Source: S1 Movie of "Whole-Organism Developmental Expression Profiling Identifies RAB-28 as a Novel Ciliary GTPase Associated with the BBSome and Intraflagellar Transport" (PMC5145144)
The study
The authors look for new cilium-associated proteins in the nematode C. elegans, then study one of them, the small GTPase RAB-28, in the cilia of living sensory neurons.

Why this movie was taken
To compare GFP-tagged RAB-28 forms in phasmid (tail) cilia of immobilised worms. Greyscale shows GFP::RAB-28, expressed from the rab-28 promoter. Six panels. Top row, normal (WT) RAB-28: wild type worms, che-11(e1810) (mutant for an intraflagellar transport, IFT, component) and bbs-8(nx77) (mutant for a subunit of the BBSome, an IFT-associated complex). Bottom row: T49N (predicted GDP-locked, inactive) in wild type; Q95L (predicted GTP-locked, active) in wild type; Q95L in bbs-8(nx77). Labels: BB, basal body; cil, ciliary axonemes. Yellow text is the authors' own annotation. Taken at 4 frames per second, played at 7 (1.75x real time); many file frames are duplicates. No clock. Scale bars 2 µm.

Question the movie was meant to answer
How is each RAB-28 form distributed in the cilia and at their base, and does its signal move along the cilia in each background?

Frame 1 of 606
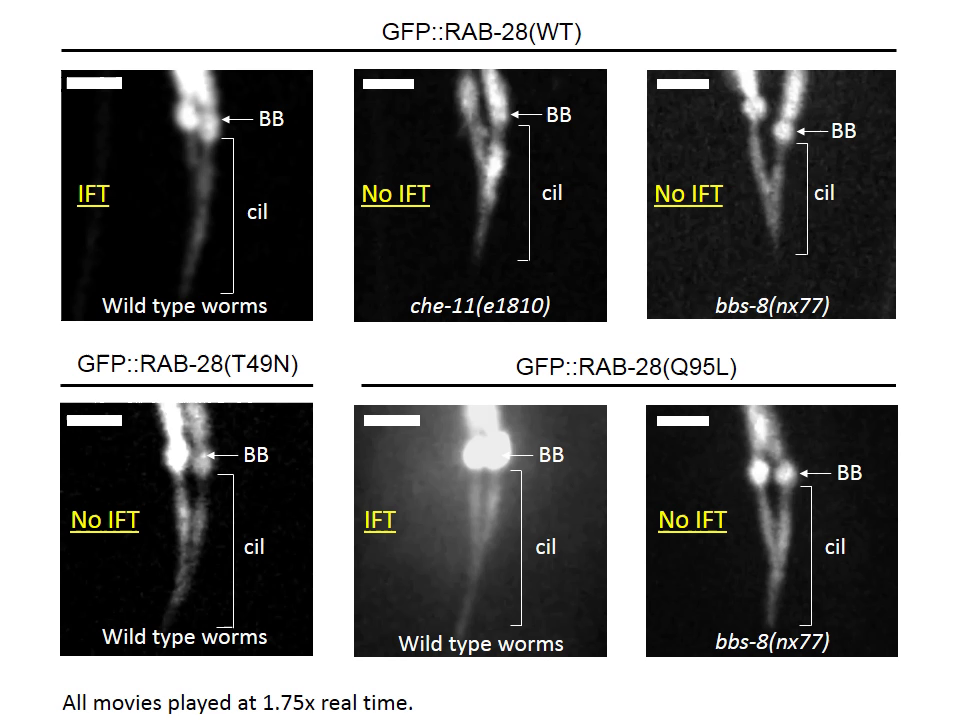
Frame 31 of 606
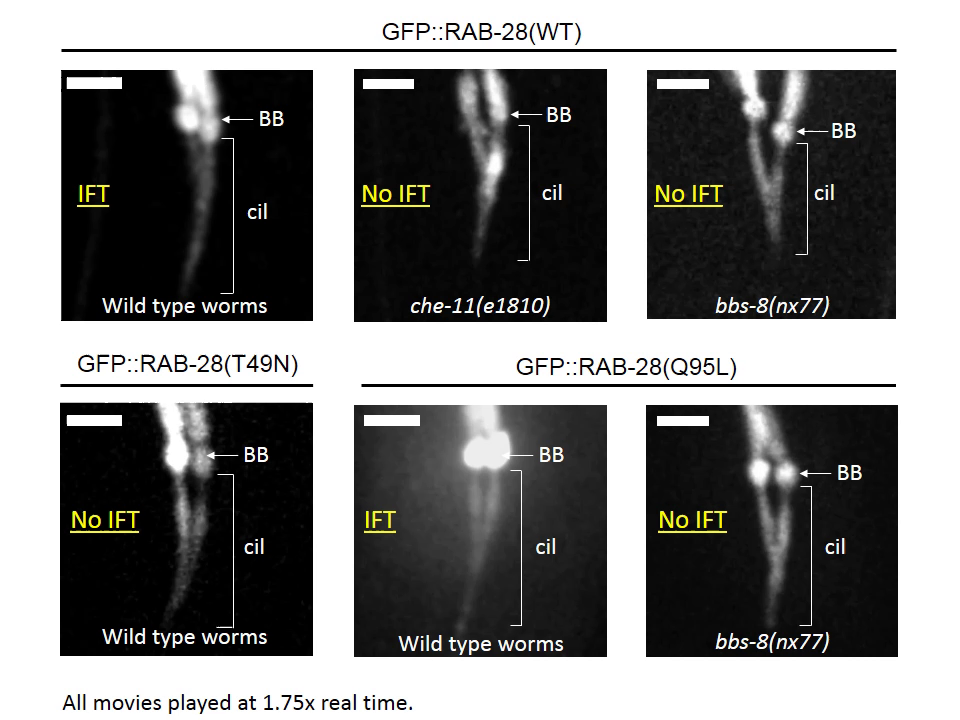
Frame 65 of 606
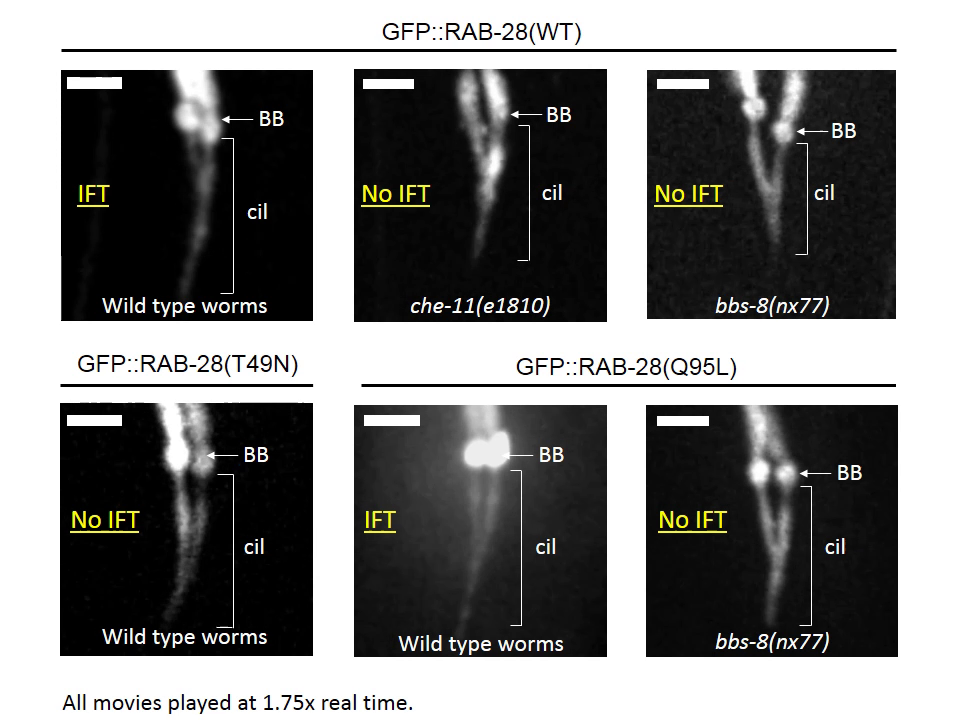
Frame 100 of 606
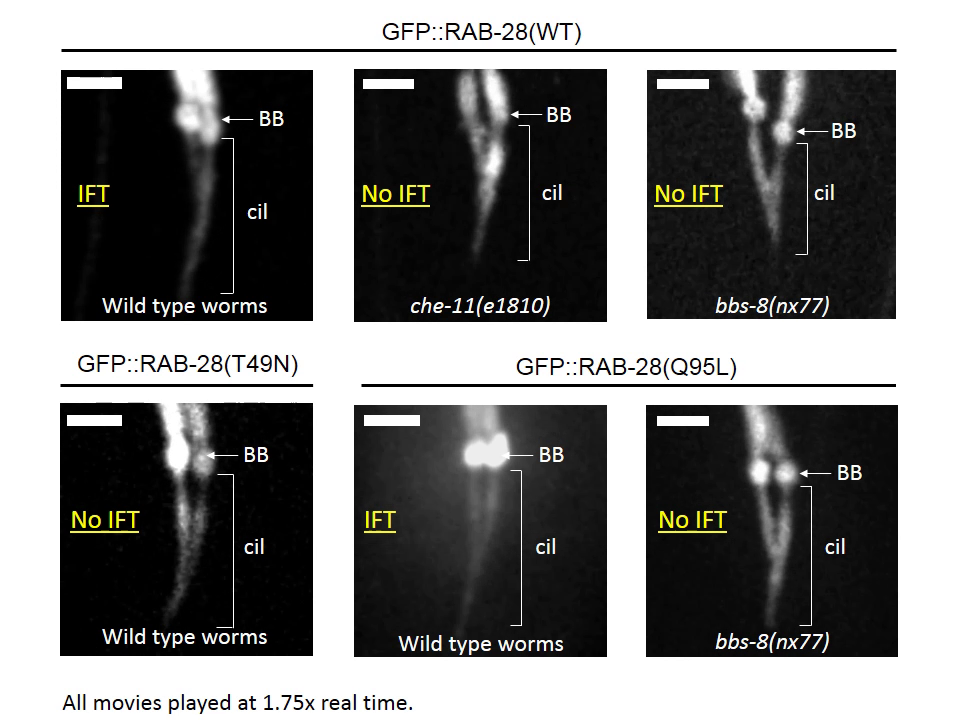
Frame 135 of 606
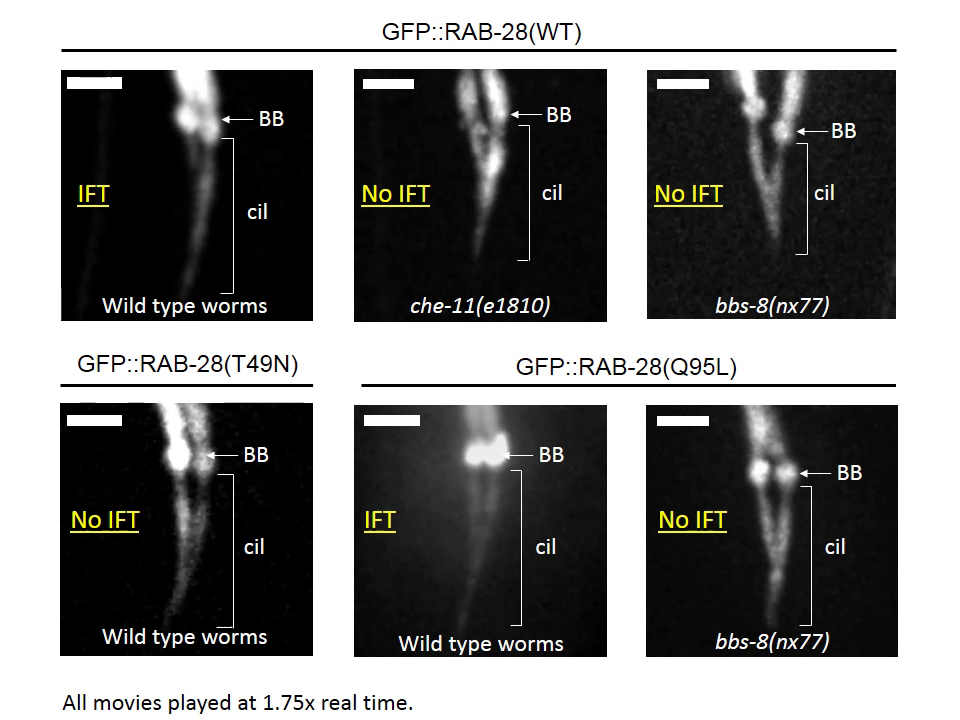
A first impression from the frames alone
Active RAB-28 returns toward the base as a bead at a steady speed well below normal retrograde IFT. Seen in frames: one distal bead keeps moving toward the base for about 1.7 µm at about 0.27–0.29 µm/s, while the base pool stays still and other patches move outward. Known from other work: dynein-driven IFT in worm cilia usually runs at about 1.1–1.3 µm/s. Inference: the steady one-way path does not look like free diffusion of one cargo. It could be drag from membrane binding, short train rides averaged by sampling, or a different retrograde route for GTP-locked RAB-28. Separate beads linked by eye would also give an apparently slow track, and only one clear example exists.

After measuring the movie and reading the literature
A slow inward-creeping spot of active RAB-28
In one worm, one spot of the locked-active protein RAB-28 crept from near the tip of a sensory cilium toward its base for about five seconds, at roughly a fifth of the speed at which inbound cargo normally travels.

RAB-28 is a lipid-anchored GTPase that rides intraflagellar transport in worm sensory cilia when it carries GTP. The reader saw one patch of the GTP-locked form creep from the tip toward the base at about 0.28 µm/s, where the paper measured about 1.4 µm/s for normal RAB-28. This is one event in one animal, with no motor marker, so its cause is untested.

The event is real. The reader's frames were 2 s apart, long enough to confuse separate beads, but the kymograph of every unique image shows one unbroken streak. A guided fit gives 0.265 µm/s over 5 s and 1.4 µm. An unguided scan scores it 7.3, against at most 4.4 in time-shuffled copies. None of the other five panels has one, although an artificial bead of similar contrast was found there every time. The cilium does not drift. The bead fades near 7 s; the bead at frame 135 is another one.

Some measurements count against a simple reading. Outward traffic in this clip is also slow, 0.5 µm/s against 0.8 in the normal panel, and even the normal panel runs below published speeds, so the absolute speed may be up to twofold low. Yet inward traffic should slightly outpace outward traffic, and here it is half as fast; no single rescaling mends that. The second movie does not repeat the creep: its one persistent Q95L bead simply stays still.

I first favoured brief rides on normal trains between stalls. A simulation went against that: the apparent pauses lie within tracking noise, constant slow motion fits on every measure, and resolved hops at normal speed fit poorly. Continuous slow pulling is now the best guess, at about 40%; hops too brief for 4 frames per second remain close behind. Membrane flow is not excluded; diffusion is unlikely.

The source paper gives no Q95L speeds in the passages read and draws no inward line this slow; its model has ordinary transport both ways. The nearest work I opened found low apparent inward speed for the channel OCR-2 in the same cilia, particularly in the distal segment, and suggested short bouts. What is left as new is a RAB GTPase doing something similar, as one patch followed for 5 s. Whether this is specific to the GTP-locked form, or common, cannot be told from one track.

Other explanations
1) Intermittent coupling to normal trains, with hops too short for 4 fps: about 30%. For: OCR-2 precedent in the same cilia; stationary Q95L bead in S2. Against: resolved stop-and-go simulated at normal speed fits poorly; finer hops not excluded.
2) Membrane flow or a moving bulge in one of two overlapping cilia: about 10%; no membrane marker.
3) Free diffusion of one patch: about 8%. Random walks at D 0.01-0.3 µm2/s give so straight and long an inward path in 0.005-0.16% of runs; generous to me, as the track was picked for straightness.
4) Wrong clock or scale: about 7% as sole cause. Against my reading: outward streaks here score best at 0.5 µm/s versus 0.8 in the WT panel, and distal WT outward peaks at 0.6 where the paper gives 1.2, so absolute speeds may be up to about twofold low. But inward/outward is about 0.5 here and about 1.1 in the paper; doubled, 0.54 is still below the slowest retrograde point in Fig 3B, about 0.85 by eye.
5) Separate beads linked by eye: about 3%; the streak is continuous in every image.

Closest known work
Nearest: PMC9300729 (opened): OCR-2 single molecules in phasmid cilia; apparent retrograde velocity lower than IFT 'in particular in the DS', no definitive explanation, short bouts suggested. Same: cilium, segment, direction. Left as new: a RAB GTPase rather than a channel, and one patch followed for 5 s whose path fits constant slow speed, rather than an averaged apparent velocity.
PMC7043889 (opened): same lab, Q95L reporter (oqEx304); IFT frequency, no slow class in passages read.
PMC5331336 (opened): dynein trains about 1.7 µm/s; single-dynein pauses about 0.7 s, longest 1 s; 12% stationary.
PMC9829181 (opened): LOV-1, no moving puncta in cilia.
PMC7963478 (abstract only): GTP-bound BBS3 diffuses on the ciliary membrane in Chlamydomonas.

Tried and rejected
Mis-linking from 2-s sampling: rejected by the full kymograph. Fourier direction filter: paints inward streaks even in panels without IFT, so not used as evidence. Second slow track at the clip's end: not above shuffle. Stop-and-go riding from near-stops: withdrawn after the simulation. 'WT has only fast inward trains': not claimed; WT's best inward score is weak (4.46 vs shuffle 4.15) and sits at 0.6 µm/s, below the paper's 1.4. The scan does find injected 1.2 µm/s inward beads (Q95L 5/6 and 6/6; WT 3/6 and 5/6 at contrast 0.15 and 0.3), so bright fast inward trains in the Q95L clip would have been seen; fainter ones would not. First S2 kymograph spoiled by the bracket, redone.

